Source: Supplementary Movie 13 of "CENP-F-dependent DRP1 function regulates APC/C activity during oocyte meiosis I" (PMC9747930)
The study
The authors collect fully grown oocytes from B6D2 F1 mice, let them mature in culture, and change the amounts of certain proteins by injecting mRNA or by antibody-based protein removal (Trim-Away). They test what the protein DRP1 does in the timing of meiosis I and in the activity of the APC/C, a ubiquitin ligase complex that includes APC2.

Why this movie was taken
It is the control for oocytes injected with Apc2 mRNA or with Apc2 plus Drp1 mRNA. One live oocyte, labelled "Control mRNA", also carries injected mRNA for eGFP-cyclin B1 (green); brightness reports how much of this tagged protein is present. There is one panel and only the green channel, filmed on a confocal microscope with a 40× objective. The printed clock gives hours:minutes after nuclear envelope breakdown, from 00:30 to 14:00, apparently about 30 min per distinct image; many frames are repeats. No scale bar is visible.

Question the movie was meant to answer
How does the level of eGFP-cyclin B1 in a control oocyte change, if at all, over time after nuclear envelope breakdown?

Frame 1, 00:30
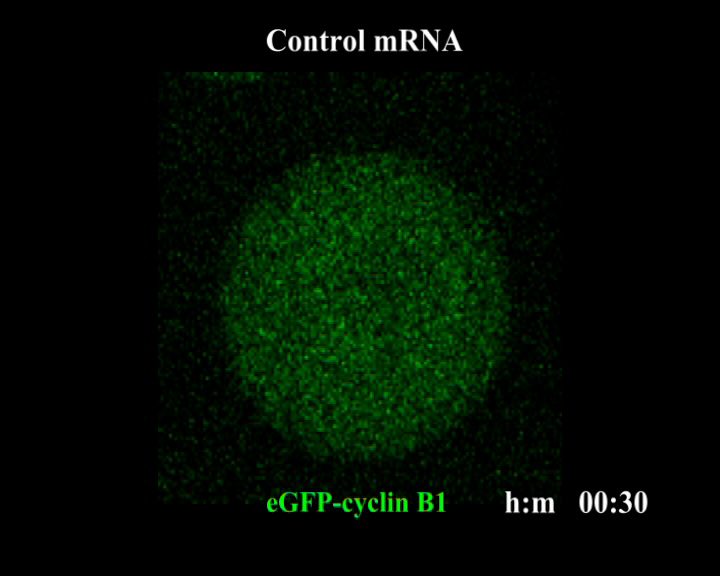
This fully grown mouse oocyte has recently resumed meiosis, and its eGFP-cyclin B1 reports the balance between synthesis from the injected mRNA and destruction by the proteasome. Cyclin B1 activates CDK1, the kinase that drives nuclear envelope breakdown and sustains M phase while the meiosis I spindle assembles. In mouse oocytes generally, cyclin B1 accumulates over several hours while the spindle checkpoint restrains the APC/C. The APC/C with its activator CDC20 then ubiquitinates cyclin B1 and securin. An excess of cyclin B1 not bound to CDK1 is known to go first, before chromosome alignment is complete, and the CDK1-bound pool goes at metaphase (PMC6416240). CDK1 activity then falls, separase cuts cohesin on the chromosome arms, homologues separate and the first polar body is extruded. APC2 is the cullin subunit of the APC/C's catalytic core, and DRP1 is best known as a mitochondrial fission GTPase. This control gives the normal timing against which extra APC2, with or without DRP1, can be judged.

At 00:30 the oocyte is early in prometaphase by its clock. The reporter is grainy but already several times brighter than the surroundings, and spread through the whole cytoplasm, so tagged cyclin B1 was being made before filming began. No sharply bounded nucleus concentrates or excludes it, which fits an envelope that has already broken down. No polar body is visible. A single frame cannot show whether synthesis or degradation is ahead.

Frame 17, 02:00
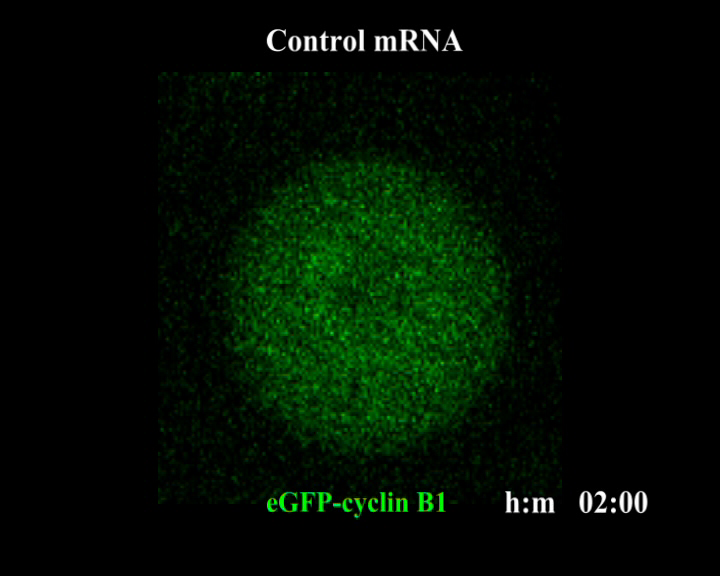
The oocyte is probably still in prometaphase, and it makes cyclin B1 faster than it destroys it. Mean eGFP-cyclin B1 over the cell rises by about a fifth between 00:30 and 02:00, much of it in the first image interval and then mainly in the inner cytoplasm, with no fall at any time point. This fits an APC/C that is not yet removing cyclin B1 in bulk, as is known for early meiosis I, when the spindle checkpoint limits APC/C-CDC20 and some early degradation can slow the build-up. CDK1 would then stay active while microtubules organise around the chromosomes.

A faint, diffuse enrichment lies off-centre in the cytoplasm at 02:00, with a weaker hint nearby at 01:00. It could be cyclin B1-CDK1 gathering on the forming spindle, where this complex is known to bind, but without a chromosome or tubulin marker it could equally be uneven cytoplasm or a shift in focus. The oocyte stays round, with no polar body.

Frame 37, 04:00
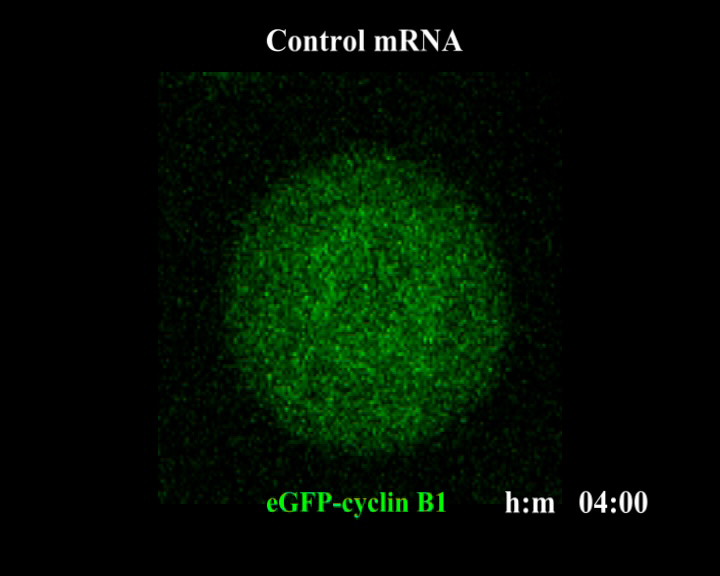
The oocyte keeps adding cyclin B1, with synthesis slightly but steadily ahead of destruction. eGFP-cyclin B1 climbs by roughly a tenth between 02:00 and 04:00, in the outer cytoplasm as well as the inner, and the cell-wide level shows no fall at any half-hour step. The APC/C is therefore not yet clearing the reporter in bulk, so CDK1 activity is probably being maintained while the spindle assembles and homologous chromosomes make and correct their attachments. The oocyte remains round, without a polar body, as expected before anaphase I.

From about 03:00, the reporter looks slightly stronger in a broken band around a marginally dimmer central region. The earlier off-centre patch now looks more like part of this band than a compact spindle signal, which weakens that reading. Mitochondria are known to gather around the spindle within two to three hours of envelope breakdown (PMC6959240), and such crowding might shape this pattern, but the contrast is too weak to identify it.

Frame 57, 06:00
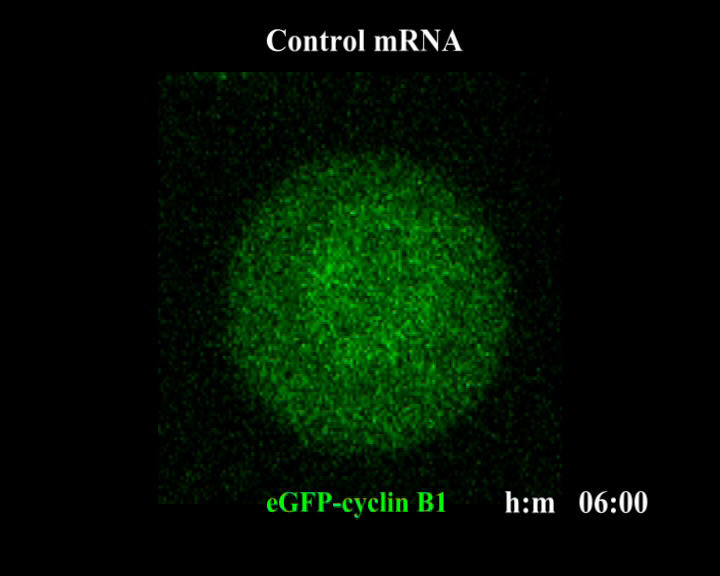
The oocyte is still accumulating cyclin B1 at six hours, though slowly, so bulk destruction by the APC/C has not become visible. eGFP-cyclin B1 averaged over the cell rises by less than a tenth between 04:00 and 06:00, with most of the gain by 05:00 and almost none from 05:00 to 06:00. Synthesis and degradation therefore come close to balance over the last hour; this does not show that the APC/C is silent. CDK1 activity is probably still high enough to maintain M phase while the bivalents align, and the round oocyte without a polar body agrees.

The inner cytoplasm carries clearly more reporter than the outer cytoplasm, in a patchy zone most obvious from 04:30 onward. The dim centre noted earlier is less distinct. Cyclin B1-CDK1 on the spindle, or cytoplasm reorganised around it, could produce this zone, but it is too broad and ill-defined to be called a spindle.

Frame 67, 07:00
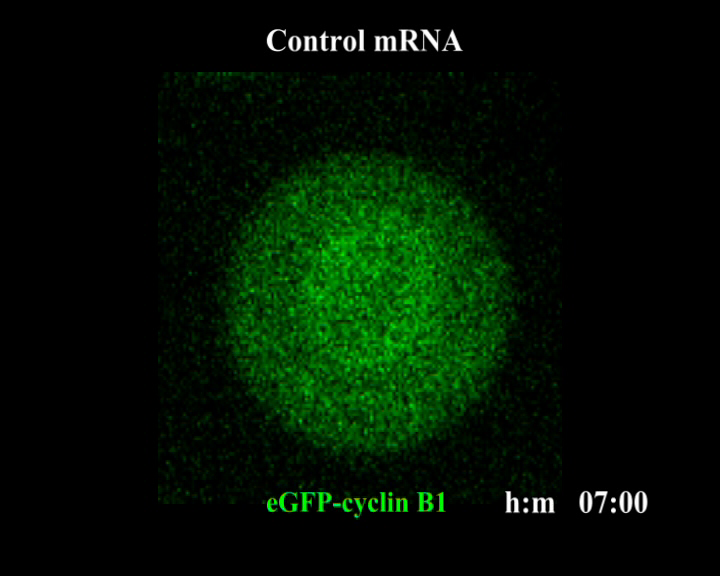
The oocyte builds up cyclin B1 again through the seventh hour, so synthesis is ahead of destruction. eGFP-cyclin B1 rises by about a tenth over the cell between 06:00 and 07:00, stronger at 06:30 and again at 07:00, in both the inner and outer cytoplasm. This runs opposite to what bulk APC/C-driven degradation would give. CDK1 is therefore probably still supported, and the spindle checkpoint, or incomplete APC/C activation more generally, could be what keeps cyclin B1 from being cleared; the reporter alone cannot say which.

The inner cytoplasm remains richer in reporter than the periphery at all three time points. This makes a lasting regional difference more likely than random noise, although the zone still has no spindle outline. The oocyte stays round, without a polar body, consistent with a cell that has not yet completed meiosis I.

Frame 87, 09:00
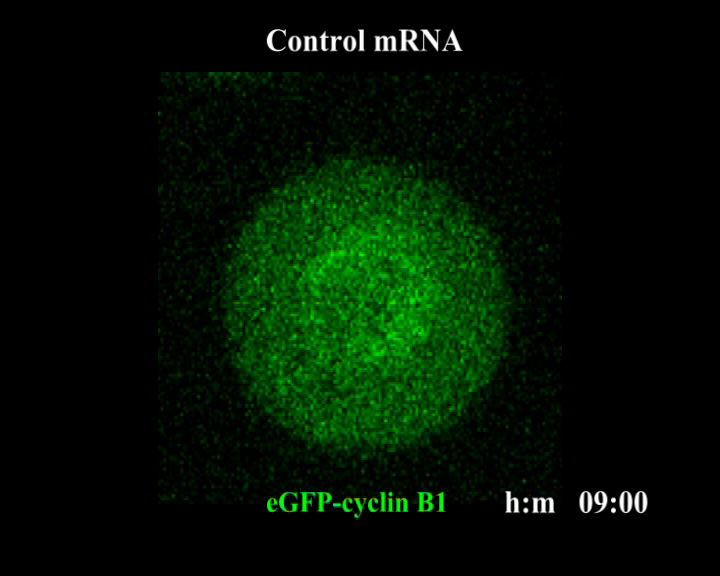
The oocyte reaches its highest cyclin B1 at about 8 to 8.5 hours, and by nine hours destruction has probably begun to overtake synthesis. eGFP-cyclin B1 keeps rising past 07:00 to a peak at 08:00-08:30, roughly three quarters above its level at 00:30. At 09:00 it is about 5% lower over the cell, the first clear drop of the record and present in most of the outer cytoplasm, so this is probably the onset of APC/C-driven clearance, although one small step does not prove it. The cell remains round without a polar body, consistent with CDK1 activity still sustaining meiosis I.

Inside the oocyte, the reporter-rich zone resolves more clearly into a broken ring around a dimmer core, recurring from 07:30 and most distinct at 09:00. The dim centre therefore probably is a real feature, despite having seemed to fade by 06:00. Organelle-rich cytoplasm around a spindle, as described in other mouse oocytes, is a plausible explanation; the reporter cannot identify the core as a spindle.

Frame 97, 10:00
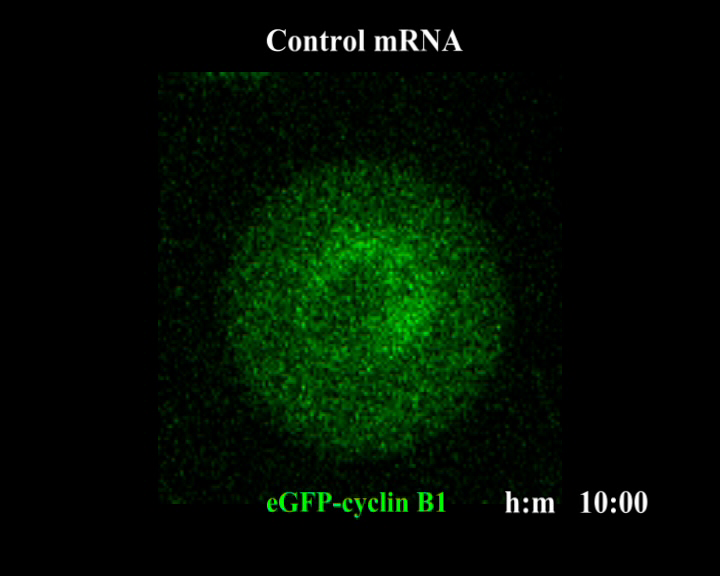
The oocyte now destroys cyclin B1 faster than it makes it. Cytoplasmic eGFP-cyclin B1 falls at 09:30 and again at 10:00, losing about a quarter of its 09:00 level in the outer cytoplasm, so the slight dip at 09:00 was probably the start of this decline. A steady loss soon after a peak is what APC/C-CDC20 would produce as the spindle checkpoint weakens. Photobleaching or focal drift could add to it, but steady bleaching alone would not readily explain a rise for eight hours followed by a fall. Much of the reporter remains and no polar body is visible. In other mouse oocytes the first cyclin B1 lost is largely an excess not bound to CDK1 (PMC6416240), so CDK1 activity may still be high during this early loss.

The broken ring fades less than the outer cytoplasm, so its dim core stands out more. Cyclin B1 may be lost more slowly there. Alternatively, mitochondria, known to gather around the meiosis I spindle, may contribute autofluorescence that persists as the reporter declines. The ring had brightened along with the reporter over the preceding hours, which suggests that much of its signal is cyclin B1; without a mitochondrial marker this is a guess.

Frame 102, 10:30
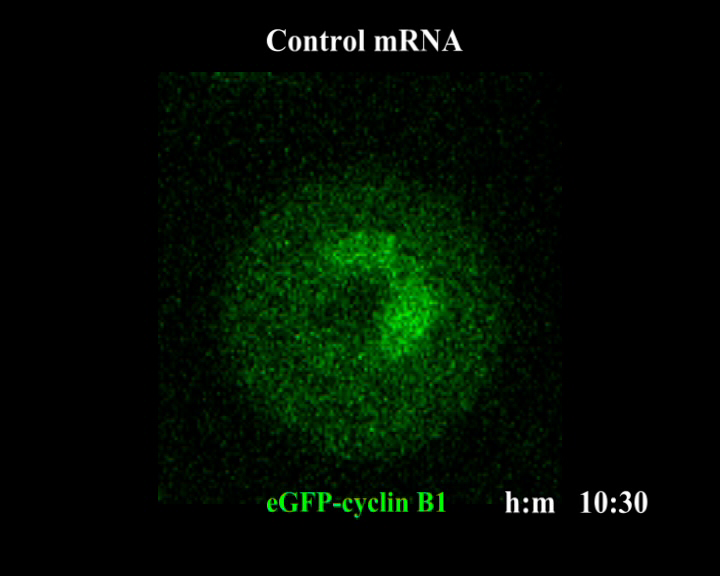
The oocyte keeps clearing cyclin B1 at about the rate of the previous hour, which strengthens the case for an APC/C-driven decline. Outer cytoplasmic eGFP-cyclin B1 drops by roughly a further sixth between 10:00 and 10:30, so destruction remains well ahead of synthesis. Securin is probably being degraded in parallel, and CDK1 activity should be falling toward the level that permits anaphase I. No polar body is visible, so completion of meiosis I has not been seen.

The broken ring has become a crescent of two compact patches along one side of the dim core, while its other side fades into the cytoplasm. The larger patch looks brighter than before, so slower local loss or persistent autofluorescence alone, as I suggested at 10:00, does not explain it. Material has probably gathered there or moved into focus: mitochondria or other organelles clustering beside the spindle, or cyclin B1 retained on a structure. Neither patch can be identified as the spindle.

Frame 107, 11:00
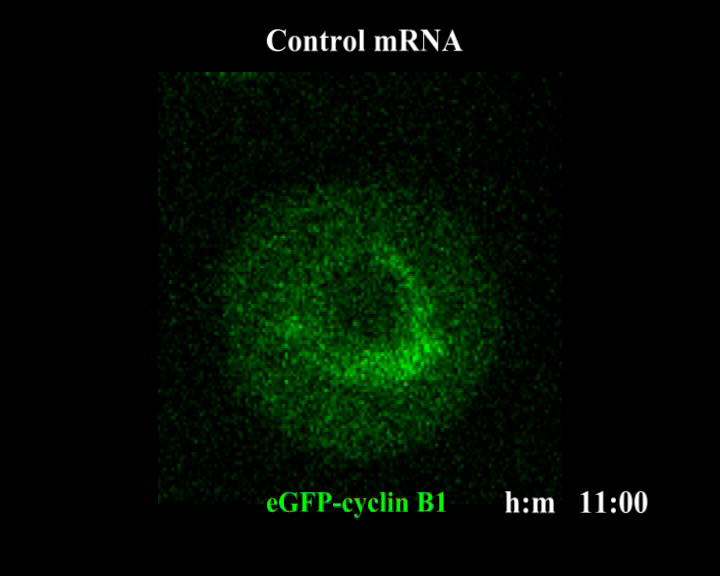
The oocyte's cyclin B1 reaches its low point as clearance slows, with destruction now close to matching synthesis. Outer cytoplasmic eGFP-cyclin B1 is only slightly weaker at 11:00 than at 10:30, about 45% below its peak at 08:00-08:30, so the APC/C may have removed much of the readily degraded pool. In other mouse oocytes anaphase starts about ten minutes before cyclin B1 reaches its minimum (PMC6168559), so anaphase I is probably near or under way here, but chromosomes are unlabelled and no polar body is visible.

The cytoplasm around the dim core has been rearranged within half an hour. One patch has dispersed, and a thin arc now runs along one flank into a brighter band at the other end, around a wider core. Such movement fits organelles shifting around a moving or rotating spindle better than cyclin B1 fixed on one structure, although a different focal plane could contribute. The cell margin beside the lost patch is flatter, drawn in by about a tenth of the radius. In other oocytes falling CDK1 activity drives the spindle into the cortex (PMC6168559), so this could be early cortical remodelling; a focus shift could also contribute.

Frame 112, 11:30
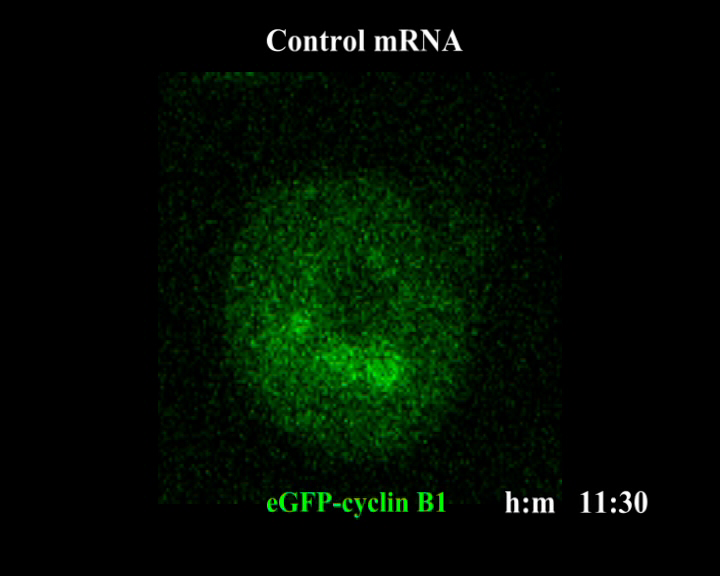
The oocyte is probably extruding its first polar body, the outcome expected once cyclin B1 and securin have been destroyed far enough for anaphase I. The main cytoplasm has drawn in on the flank where the thin arc ran. A faint, separate area of reporter now lies just outside its upper part, across a darker gap. Its outline is too weak to confirm a polar body from this time point alone, and a change of focus or cell rotation could contribute.

The arc has dispersed and the dim core has partly filled in, leaving two joined patches and a smaller spot on the side away from the possible polar body. In other mouse oocytes, mitochondria around the spindle are largely kept in the egg at this division, so this could be organelle-rich cytoplasm staying behind. Cytoplasmic eGFP-cyclin B1 is about level with 11:00, so its rapid loss has stopped, with destruction and synthesis now roughly balanced at a low level.

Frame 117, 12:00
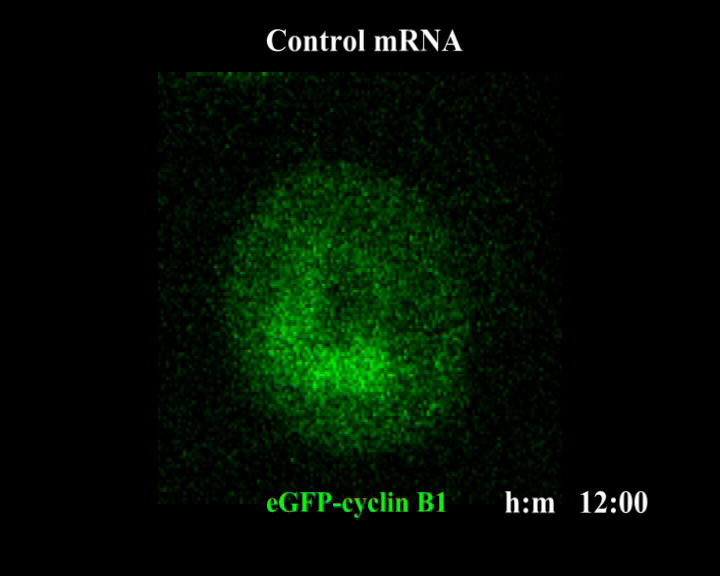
The oocyte now makes cyclin B1 faster than it destroys it, so recovery has begun. eGFP-cyclin B1 is higher than at 11:30 by more than a tenth, averaged over the cell. The gain includes the outer cytoplasm well away from the bright inner patches, so redistribution from those patches does not explain all of it, although a focus change could contribute. In other mouse oocytes, cyclin B1 builds up again after anaphase I as CDK1 recovers for meiosis II, and this could be its start. The inner cytoplasm on the side away from the flattened flank brightens most.

The two patches and smaller spot have merged into one diffuse crescent around the dim core. Organelle-rich cytoplasm spreading out as the spindle reorganises would fit, and mitochondria in other oocytes collect behind the migrating spindle (PMC6959240), though no structure is marked. The flank is at its most drawn in, and a fainter separate area of reporter still lies just outside it. It is dimmer than at 11:30 but remains above the surroundings, which supports a polar body pressed against that flank and partly out of focus.

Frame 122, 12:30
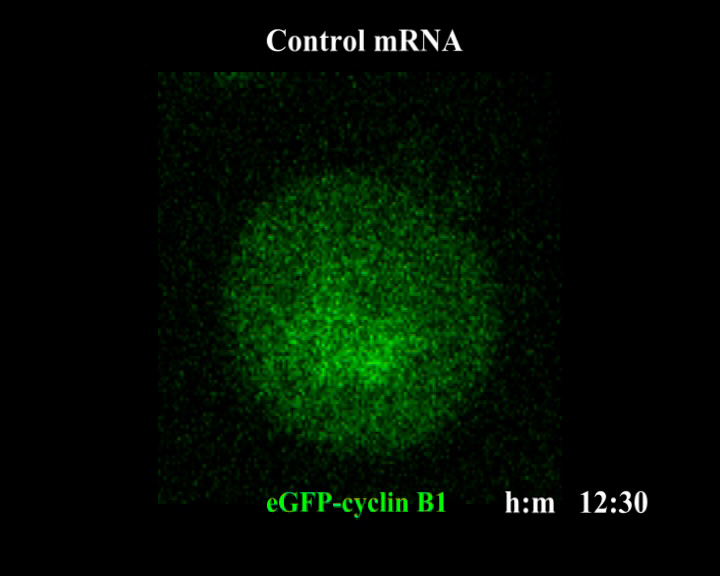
The oocyte spreads its reporter more evenly while cyclin B1 synthesis stays at least level with destruction. The crescent loses contrast and becomes a diffuse inner patch that extends into the former dim core, while eGFP-cyclin B1 in the outer cytoplasm looks level to slightly stronger, most clearly on the flank that had drawn in. The extra brightness of the inner crescent at 12:00 was therefore partly local crowding or focus, but the gain in the rest of the cytoplasm has been kept. This fits falling APC/C activity and CDK1 recovering toward meiosis II.

The flattened flank has filled out again and the cell is nearly round. Cortical relaxation after division could do this, as could rotation or a different focal plane. The separate faint reporter area is still present and now sits just outside the upper margin, at about twice the signal of the empty surroundings. Its position beside a margin that had drawn in makes a first polar body the most likely identity, although it has no sharp outline. Dispersal of the core and crescent would suit organelles spreading as the spindle reorganises, though neither is marked.

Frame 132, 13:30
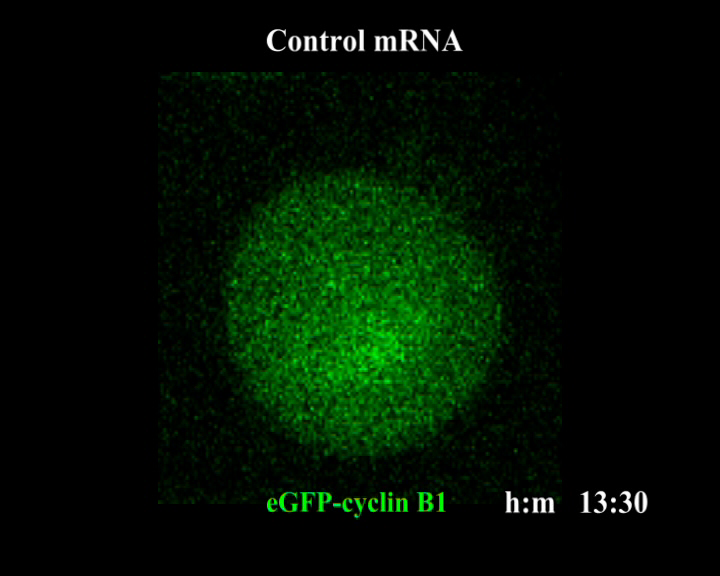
The oocyte is making cyclin B1 faster than it destroys it, and the recovery continues. Cytoplasmic eGFP-cyclin B1 strengthens through 13:00 to 13:30, by about a seventh over the hour from 12:30, including in the outer cytoplasm all round the cell, so redistribution from the inner patch alone does not explain it. In other mouse oocytes, APC/C activity drops after anaphase I and cyclin B1 builds up again, restoring CDK1 activity for the meiosis II spindle without an interphase. A gain after clearance fits that sequence, although a focal change could contribute and no meiosis II spindle is marked.

The inner patch stands out less as the surrounding cytoplasm brightens, and the former dim core is no longer distinct. The faint separate reporter area stays beyond the upper flank at both time points while the oocyte brightens. A compartment that has held the same place outside the cell since 12:30, and that does not gain reporter with the oocyte, is what a cut-off polar body would give, so extrusion is now probable even though no sharp outline resolves.

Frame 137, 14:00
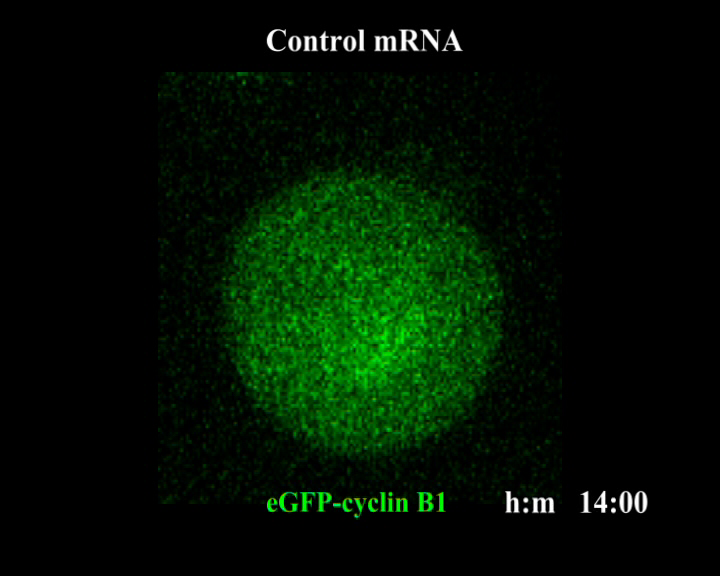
The oocyte keeps rebuilding cyclin B1, with synthesis still ahead of destruction. Cytoplasmic eGFP-cyclin B1 gains nearly another tenth by 14:00, including in the outer cytoplasm, and comes close to its 08:00-08:30 peak, with no second clearance. In other mouse oocytes, EMI2 restrains the APC/C after meiosis I, letting cyclin B1 and CDK1 hold the egg at metaphase II; this cell may be approaching that state, which the reporter cannot confirm.

The inner patch is now more drawn out and blends into the cytoplasm, probably through organelle rearrangement or a focal change. The faint separate area beyond the upper flank persists without a sharp outline and without brightening, so it is probably the first polar body, out of focus. Overall, this control accumulates cyclin B1 to about 8 to 8.5 hours, loses it mainly between 09:00 and 10:30, reaches its minimum at about 11:00, then rebuilds nearly all of it.

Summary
This mouse oocyte sets cyclin B1 by balancing synthesis against proteasomal destruction. In mouse oocytes generally, the spindle checkpoint restrains APC/C-CDC20 while bivalents attach; APC/C then marks cyclin B1 and securin for destruction, an excess of CDK1-free cyclin B1 going first (PMC6416240), CDK1 falls, separase is freed and homologues separate. Here, eGFP-cyclin B1 began low and diffuse at 00:30 and rose to a peak at 08:00-08:30. It dipped at 09:00, fell steadily to 10:30 and reached its minimum at about 11:00, as APC/C activation would predict. As it fell, an inner ring around a dim core became a crescent, which lay on the opposite side by 12:00. One flank drew in from 11:00 to 12:00, and a faint reporter area appeared just outside it at 11:30 and stayed to 14:00, so the first polar body was probably extruded, though its outline never resolved. From about 12:00 the reporter recovered throughout the cytoplasm and the cell then rounded up, probably with cyclin B1 rebuilding toward meiosis II. APC/C, CDK1, spindle and chromosomes were not marked.

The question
In this control oocyte, eGFP-cyclin B1 rises, peaks, falls and recovers. Mean signal over the cell, above background, rises by about three quarters from 00:30 to 08:00, with little gain between 05:00 and 06:00. It then falls by about 40% by 11:00 (45% in the outer cytoplasm), at a nearly constant rate between 09:00 and 10:30. It is rising again by 12:00 and is within about 5% of its peak at 14:00. The movie answers the direction and timing of change clearly for this cell, but the amounts only partly: the brightness scale is not calibrated, sampling is about every 30 min, focus may shift, and the inner patches brighten while the outer cytoplasm dims. Recovery argues against bleaching as the main cause. One oocyte gives no spread of timing.

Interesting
1. Inner patches stay bright, and one brightens, while the outer cytoplasm loses reporter (10:30). Local protection of cyclin B1, crowded organelles or autofluorescence could explain this. The ring had brightened with the reporter up to 08:00, which makes autofluorescence alone less likely. The pattern is clear, its cause uncertain. Imaging uninjected oocytes, eGFP alone and non-degradable cyclin B1, with mitochondrial and spindle dyes, would separate these.

2. The crescent moves from one side of the dim core to the other between 10:30 and 12:00, ending away from the probable polar body, then disperses. In other mouse oocytes mitochondria collect behind the migrating spindle (PMC6959240), so organelles may be reorganising around a migrating or dividing spindle; cell rotation or focal drift could mimic this. I am moderately sure of the rearrangement, unsure of the mechanism. Full z-stacks with chromosome, tubulin and mitochondrial markers, plus brief actin inhibition, would test it.

3. One flank draws in as clearance ends, most deeply at 12:00 when the reporter is already recovering, and fills out by 12:30, with the probable polar body just outside. The polar body might press on this flank, or cortical tension might change as CDK1 falls and returns; in other mouse oocytes CDK1 inactivation drives the spindle into the cortex and makes it protrude (PMC6168559). I am fairly sure of the shape change, unsure of the cause. Transmitted light with a membrane marker, and a CDK1 activity sensor, would test this.

